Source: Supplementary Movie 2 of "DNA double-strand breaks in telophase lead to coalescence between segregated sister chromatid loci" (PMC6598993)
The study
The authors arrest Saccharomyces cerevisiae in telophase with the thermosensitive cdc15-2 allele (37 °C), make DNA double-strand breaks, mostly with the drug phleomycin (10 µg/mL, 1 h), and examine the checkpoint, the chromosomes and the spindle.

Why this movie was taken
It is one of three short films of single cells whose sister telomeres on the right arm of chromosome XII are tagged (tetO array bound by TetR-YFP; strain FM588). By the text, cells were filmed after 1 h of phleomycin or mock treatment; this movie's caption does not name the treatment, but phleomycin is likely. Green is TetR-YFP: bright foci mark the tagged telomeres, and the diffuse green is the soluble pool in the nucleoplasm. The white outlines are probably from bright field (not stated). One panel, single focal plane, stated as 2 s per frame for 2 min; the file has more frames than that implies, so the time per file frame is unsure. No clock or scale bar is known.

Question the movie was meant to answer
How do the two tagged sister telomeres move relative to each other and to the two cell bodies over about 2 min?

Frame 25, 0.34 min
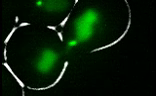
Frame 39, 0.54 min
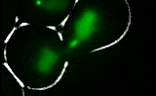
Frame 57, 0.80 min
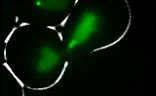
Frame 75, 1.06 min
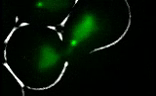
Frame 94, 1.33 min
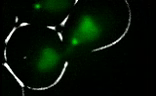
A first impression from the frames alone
Sister telomeres switch from repeated parting to lasting contact. Seen: one focus lengthens, resolves into two (about 0.40-0.47 min), closes, parts again less widely (about 0.61-0.74), then rounds up within a few seconds around 0.81-0.86 and is not resolved again for about 70 s. Inference: the distance between sisters may have two regimes, loose contact and then capture, rather than one steady random motion. The alternatives are chance within a confined space and sisters stacked in depth. The telomeres also look merged before 0.2 min, so the unstable period lies between two merged periods. The background does not explain what ends it.

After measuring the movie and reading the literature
Sister chromosome ends part, then stay together
In one arrested yeast cell, two matching chromosome ends that look merged pull apart for about half a minute, by up to roughly 1 micrometre, then rejoin and stay together for the last 70 seconds; whether they were captured or simply met by tethered random motion cannot be told from this film.

When chromosomes break in a yeast cell that has already separated them, sister chromosome ends can meet again. This movie follows one pair in one cell. The first reader saw them part twice, then stay together, and suggested a change from loose contact to capture.

The sequence is real in that one cell. The file holds about 60 true exposures, each repeated two or three times. One spot stretches and splits to about 10 pixels (roughly 1 micrometre, scale inferred), nearly closes, parts again to about 8 pixels, and closes at frame 58. It is not resolved again for about 35 exposures, or 70 seconds. Brightness relative to a spot in a neighbouring cell does not halve, so bleaching or loss of one sister from focus is unlikely. A small depth offset remains possible.

What ends the parting is untested. Capture would need contact times from many cells, 3D films, mock controls and a repair marker; none is available. One test could be run, and it went against capture. The spot narrows somewhat after closing, though unsteadily, but in Movie 3 a contact that soon fails is just as compact, and in Movie 1 a lasting contact broadens again.

Chance is hard to rule out. A constant opening rate yields so long a closed run with probability 0.23-0.47. Simulated tethered motion gives 11-40% with a memory of 24-50 seconds, but 12% or less with a shorter one. Holding the pair as tightly as seen is rarer, 0-11%, and few simulations match at all. These numbers count partly against my preferred reading.

Lasting closure repeats in 1 of 2 telomere movies (Movie 1, about 80 seconds; not Movie 3). The full order of merged, apart and lastingly merged is clear in none of five other movies. Three of those follow a different locus and are too dim to time.

The paper already calls this cell stable coalescence with brief parting, although its '2-4 seconds' is shorter than the roughly 24 seconds measured. It states that contacts outlast simple Brownian motion and plots one trace that falls to zero and stays. Coalescence is more frequent without Rad52, so Rad52 is not needed for meeting; whether it matters for lasting contact is not shown. The nearest independent work, on homologs in yeast meiosis, finds a similar mixture of contacts explained by subdiffusion.

I confirm the observation, leave the cause open, and put capture as a distinct new step at about 10%. What remains as new is small: the order of events in one cell and a corrected parting time.

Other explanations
1. True capture by a repair intermediate, renewed cohesion or entanglement (about 25%). For: lasting closure in this cell and Movie 1; the authors state that coalescence outlasts Brownian expectation; cohesin partly re-forms after breaks in telophase. Against: compactness does not separate lasting from failing contacts; one switch per cell; authors' choice of cells; no repair marker. Without Rad52 coalescence is more frequent (about 20% vs 7%; Fig. 4c), so Rad52-dependent exchange is not needed for meeting; duration without Rad52 is not given, and the ten rad52 phleomycin traces in Fig. 4d show no lasting zero, so a Rad52 role in lasting contact is not excluded.
2. Changed pulling along the bridge (about 7%). For: after frame 34 the open pair lies at 33-68 degrees, roughly the neck axis by eye, and the nuclear lobe is drawn out then and rounder later. Against: no spindle marker, no measured link.
3. Sisters stacked in depth as the full explanation (about 2%). Against: brightness does not halve and the late spot is narrow. A small depth offset is not excluded in one plane.
4. Display, drift or duplicate frames (under 1%): two foci are plain in raw frames.

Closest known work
Nearest: PMC6598993 (opened; the source): same loci, strain and cells; stable and unstable coalescence; non-Brownian duration claimed. Left over: only the ordered change within one cell and the corrected length of the parting.
PMC8944930 (opened): tagged homologous loci in yeast meiosis, 3D, 25 min at 30 s; alternate between together and apart; power-law contact times fitted by subdiffusion better than a single rate. Same: mixed contacts between two tagged copies. Differs: homologs, meiosis, slower sampling.
PMC12604858 (opened, keyword passages): same group, cohesin after breaks in telophase; no contact-time data in passages read.
PMC11253511, PMC3547833 (not opened; title and opening only): Msc1 in late-mitosis repair; meiotic collision assay.

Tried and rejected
My first reading, that the closed spot tightens in steps as a sign of capture, is withdrawn: the tightening is not steady, and a failing contact is equally compact. Automatic peak pairing gives false distances in Movie 1 (over 15 px) and false zeros in Movie 3 when one focus is dim; images were used there. Movie 1's neighbour focus is too diffuse for a width control. Single-Gaussian fits failed at frames 15-28. Two-spot fits with sigma fixed at 1.5 px return about 2 px for round spots, so do not prove residual separation. Simulations used a coarse grid with features chosen after seeing the data; the probabilities are a guide only.

